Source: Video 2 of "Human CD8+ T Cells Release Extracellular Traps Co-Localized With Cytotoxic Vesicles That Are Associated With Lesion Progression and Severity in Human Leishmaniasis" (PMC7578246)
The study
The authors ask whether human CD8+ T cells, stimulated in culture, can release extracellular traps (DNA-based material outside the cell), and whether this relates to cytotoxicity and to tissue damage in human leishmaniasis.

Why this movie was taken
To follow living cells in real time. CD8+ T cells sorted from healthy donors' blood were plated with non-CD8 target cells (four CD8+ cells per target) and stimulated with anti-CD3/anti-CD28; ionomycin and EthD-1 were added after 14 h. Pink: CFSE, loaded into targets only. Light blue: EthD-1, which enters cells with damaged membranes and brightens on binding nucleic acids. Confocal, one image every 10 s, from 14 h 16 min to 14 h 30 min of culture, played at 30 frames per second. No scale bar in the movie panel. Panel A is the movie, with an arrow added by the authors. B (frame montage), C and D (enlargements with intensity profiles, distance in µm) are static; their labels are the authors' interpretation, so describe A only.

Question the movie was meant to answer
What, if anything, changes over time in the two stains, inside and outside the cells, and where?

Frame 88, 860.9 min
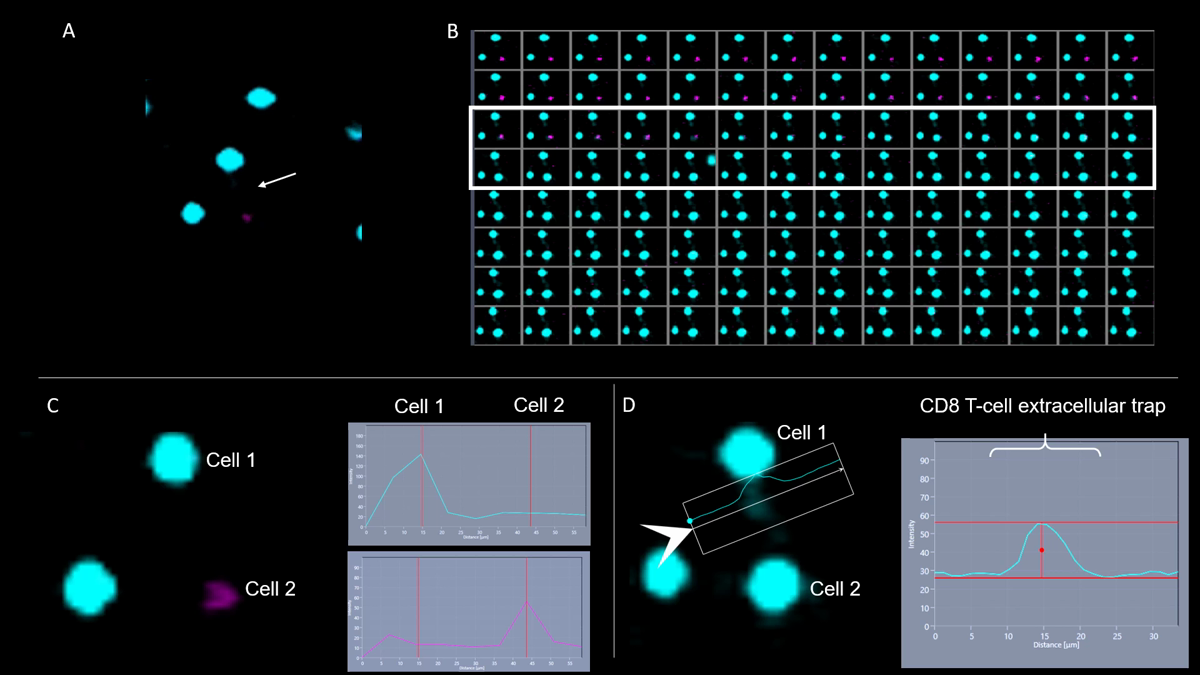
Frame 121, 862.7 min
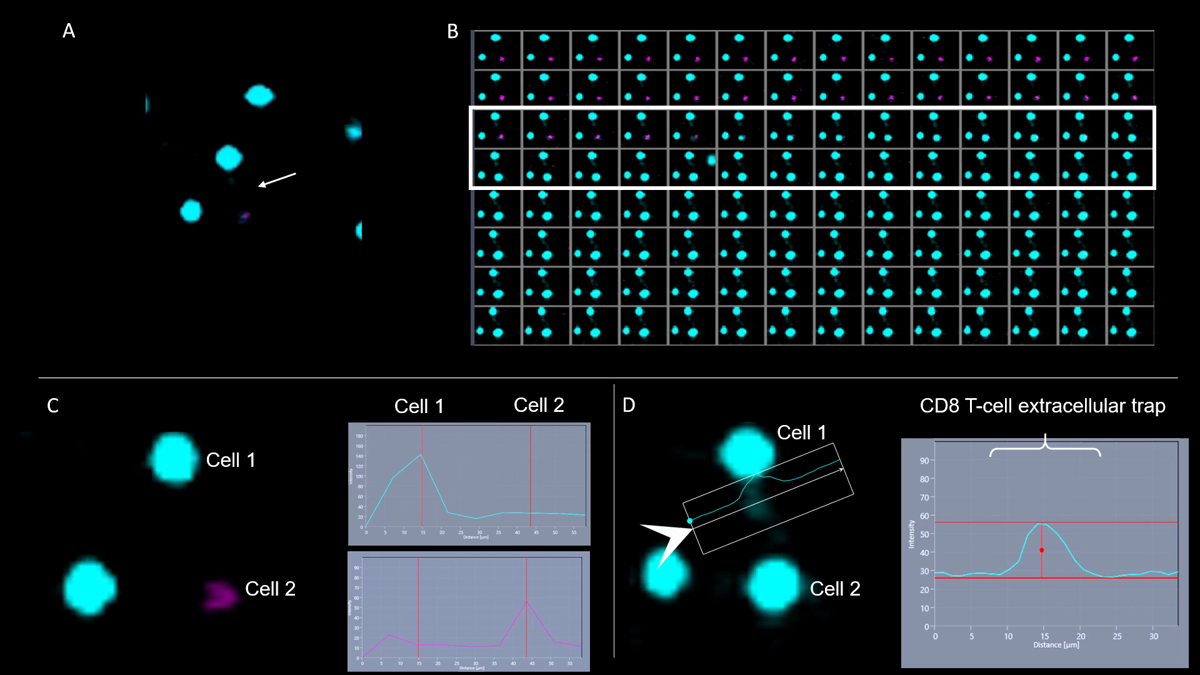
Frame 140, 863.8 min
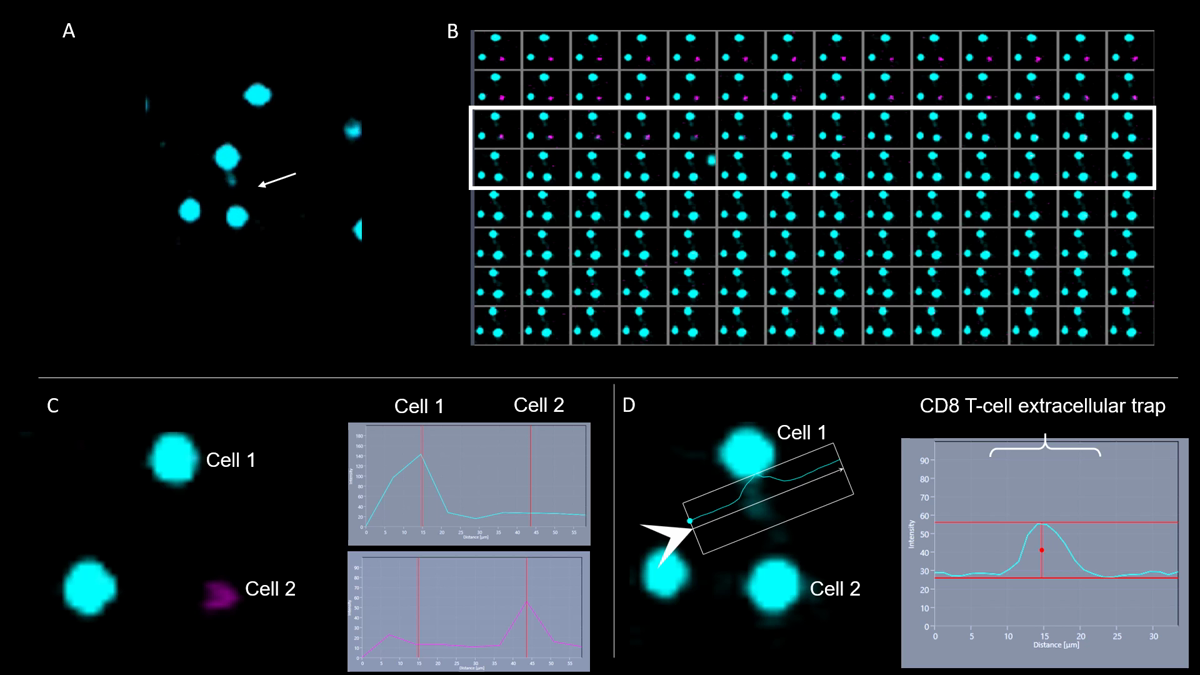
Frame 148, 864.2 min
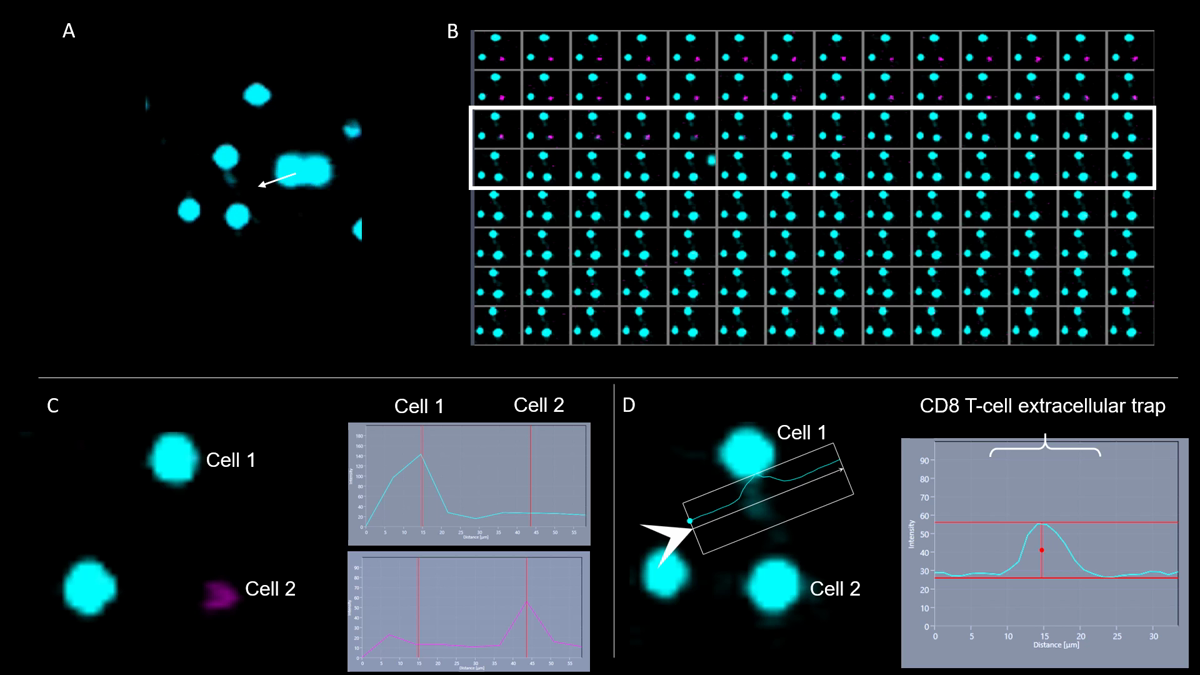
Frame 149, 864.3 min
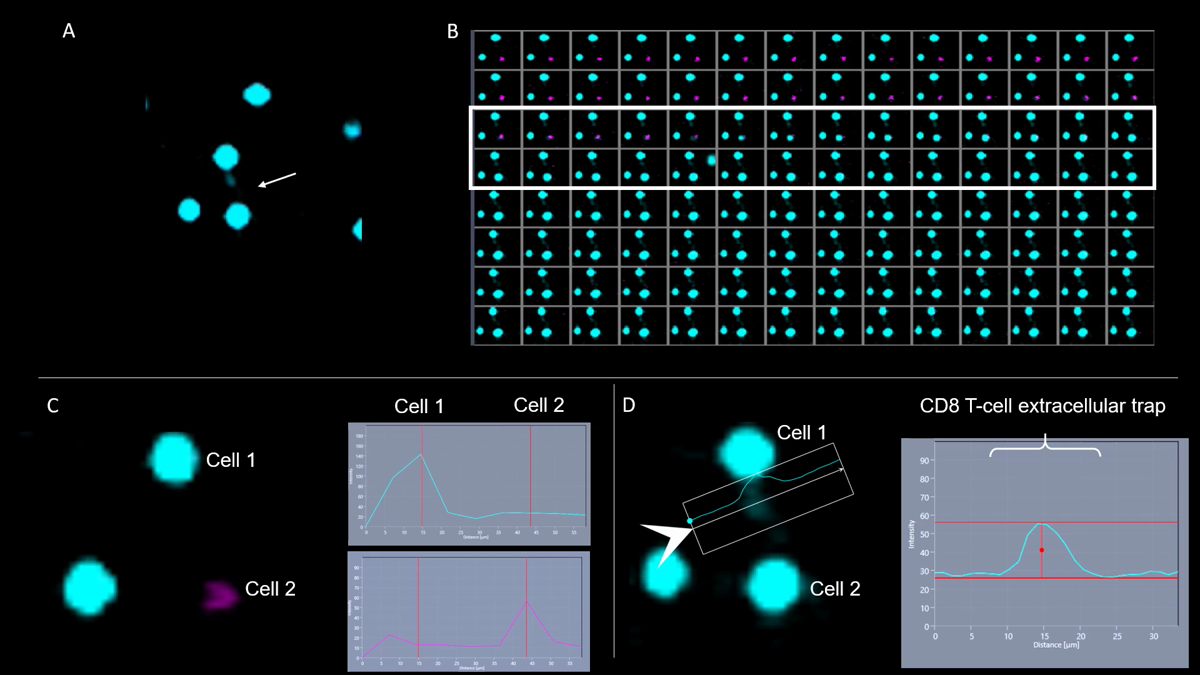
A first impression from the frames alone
Two cells change almost together, and the target's leak comes first. The notes give this order: weak EthD-1 in the target from about 862.3 min, sudden brightening of the patch under the upper dead cell at about 863.2 min, then abrupt filling of the target at about 863.5 min. Both abrupt steps fall within about six images in a movie otherwise quiet for minutes. If the two times were independent and uniform, that closeness would occur by chance about 5% of the time, although the pair was chosen after the fact. The order is hard to fit to a simple 'trap reaches target, target dies' scheme. Guesses that fit include: the leaking target releases something (proteases, nucleases, ATP) that loosens chromatin in the dead neighbour; ionomycin or a local mechanical disturbance acts on both; or a connection too faint to see already links them. No visible strand reached the target before its first dye entry.

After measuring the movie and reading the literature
Target cell leaks before neighbour's DNA strand brightens
In the single cell pair filmed (1 of 1), the target cell began taking up a dead-cell dye about 8 to 19 images before a faint strand beside its dead neighbour suddenly brightened, so that brightening did not start the leak, but whether either cell affected the other is untested.

Said first: the tests that would show one cell acting on the other (many pairs, random pairing, no ionomycin, raw focus-corrected stacks) cannot be run. There is 1 target, 1 patch and 1 movie; the other movie is fixed material.

What is seen in that pair is the first reader's order. After correction for CFSE bleed, dye in the target rises from frame 110-120, depending on threshold and data source, and doubles about every four images. The patch beside the dead upper cell then jumps about fourfold in one image at frame 129, and the target fills abruptly at frame 135 while its stained area grows. The static montage matches the movie tile for frame and shows the same order, so compression of the moving panel did not create it.

The source paper presents a trap released toward a live cell that dies after contact. By the tile match, Figure 6A marks the trap at frame 129 and the transition at 134, so it already plots both abrupt events. The earlier leak is faintly visible in its first row but not mentioned. The marked event therefore did not start the leak.

Several measurements pull the other way. The patch is faintly present from frame 1 and brightens slowly, from a mean of 223 to 913, before the step. Its stem rises from about frame 105, before the nominal leak onset. Two control cells show much of the same edge drift, and the remainder does not pass 3 SD until 129, so an early weak trap change is neither shown nor excluded. The gap is dark until after filling, but the display sets faint signal to black. The target's dye slope also rises after the step, which exponential growth or help from the strand would both produce.

The claimed coupling is weaker still. The 4.6% chance figure is post hoc from one pair. The one-image step could be chromatin release, debris attaching or movement into focus. Slow leakage followed by abrupt failure is ordinary dying-cell behaviour; sudden secondary necrosis with swelling is described in single-cell killing work, and staged permeability elsewhere.

Two more limits: 259 mostly distinct images at 10 s make 43 min, not 14, so the six-image lag is 20 or 60 s; and red signal falls as the target fills, so lack of CFSE does not prove that the upper cell is CD8+.

Verdict: the order is real in 1 of 1 pair and weakens the paper's causal reading of its only live example. Cause, mechanism and generality are untested.

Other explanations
1) The authors' scheme, trap reaches target and target dies. For: tail faintly present from frame 1, creeping up before the leak; step precedes the abrupt fill by 6 images; slope rises after the step. Against: leak precedes the bright step; gap dark until after filling. Overall ~25% if an unseen strand or earlier contact is allowed; as literally marked in Figure 6A, ~7%.
2) Target leak provokes the neighbour's strand. For: order. Against: n=1, no molecular marker, one-image step then plateau, tail already there and already creeping up. ~6%.
3) Shared trigger (ionomycin, mechanical disturbance). For: ionomycin throughout; small shared edge drift from ~frame 105. Against: no large field-wide change at 129; the floating object appears only at 148. ~20%.
4) Patch step is attachment of debris or movement into the focal plane. For: one-image step, flat plateau, drifting specks, shared drift. Against: stem and body rise together, attached. ~35%; compatible with the best explanation.
5) Compression or display gain. Against: montage agrees and Figure 6A shows it. <3%.
6) The EthD-1 object is not the CFSE cell. For: pink is a small cap (~100 px) with EthD-1 centroid 4-10 px to its left. Against: pink lies within the final outline and red signal falls as cyan fills. ~10%.
Identity limit: montage red peak in the target falls 230 -> 95 -> 51, though a pink rim survives several images after filling. Lack of CFSE therefore does not prove that the upper dead cell is CD8+ rather than a dead target.

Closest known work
Nearest: PMC7578246 (opened), the same pair, filament then death. Left as new: only the timing of the target's earlier dye entry in 1 of 1 pair, and the clock mismatch. 
PMC8998317 (opened, passages): review repeating the strand-then-death account; no re-timing. 
PMC9043813 (opened, passages): single human CD8+ T cell killing, with secondary necrosis as a sudden signal drop with volume increase; same kind of abrupt step, different targets, no traps. 
PMC10657445 (opened, passages): swelling and NINJ1; small-dye entry can occur without large-molecule release; different cells. 
PMC3171411 (opened, passages): targets can exclude PI at perforin doses that deliver granzyme, so the leak should not be read as perforin. 
PMC11850619 (opened, one passage): perforin and pH; not informative on timing. 
PMC11947162 (search abstract only): ferroptosis spreading by membrane contact; no contact is seen here. 
No re-analysis of this video was found in ten searches (36 return results); that is absence from title and abstract search, not proof.

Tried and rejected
Video compression as cause of the patch step: rejected by montage and Figure 6A. Field-wide jump at 129: not seen. Jolt by the floating object: only at 148. CFSE bleed as cause of the leak: rejected by regression. Stem growth from ~105 as an earlier trap event: tested against two control cells; residual stays under 3 SD until 129, so neither shown nor excluded. Earlier wording that pink is gone from frame 135 withdrawn: cyan masks it and a rim persists; direct red measurement still shows a fall. First tracking failed through bad seeds, redone. Montage windows for frames 116-129 in a check caught a row border and are not used.

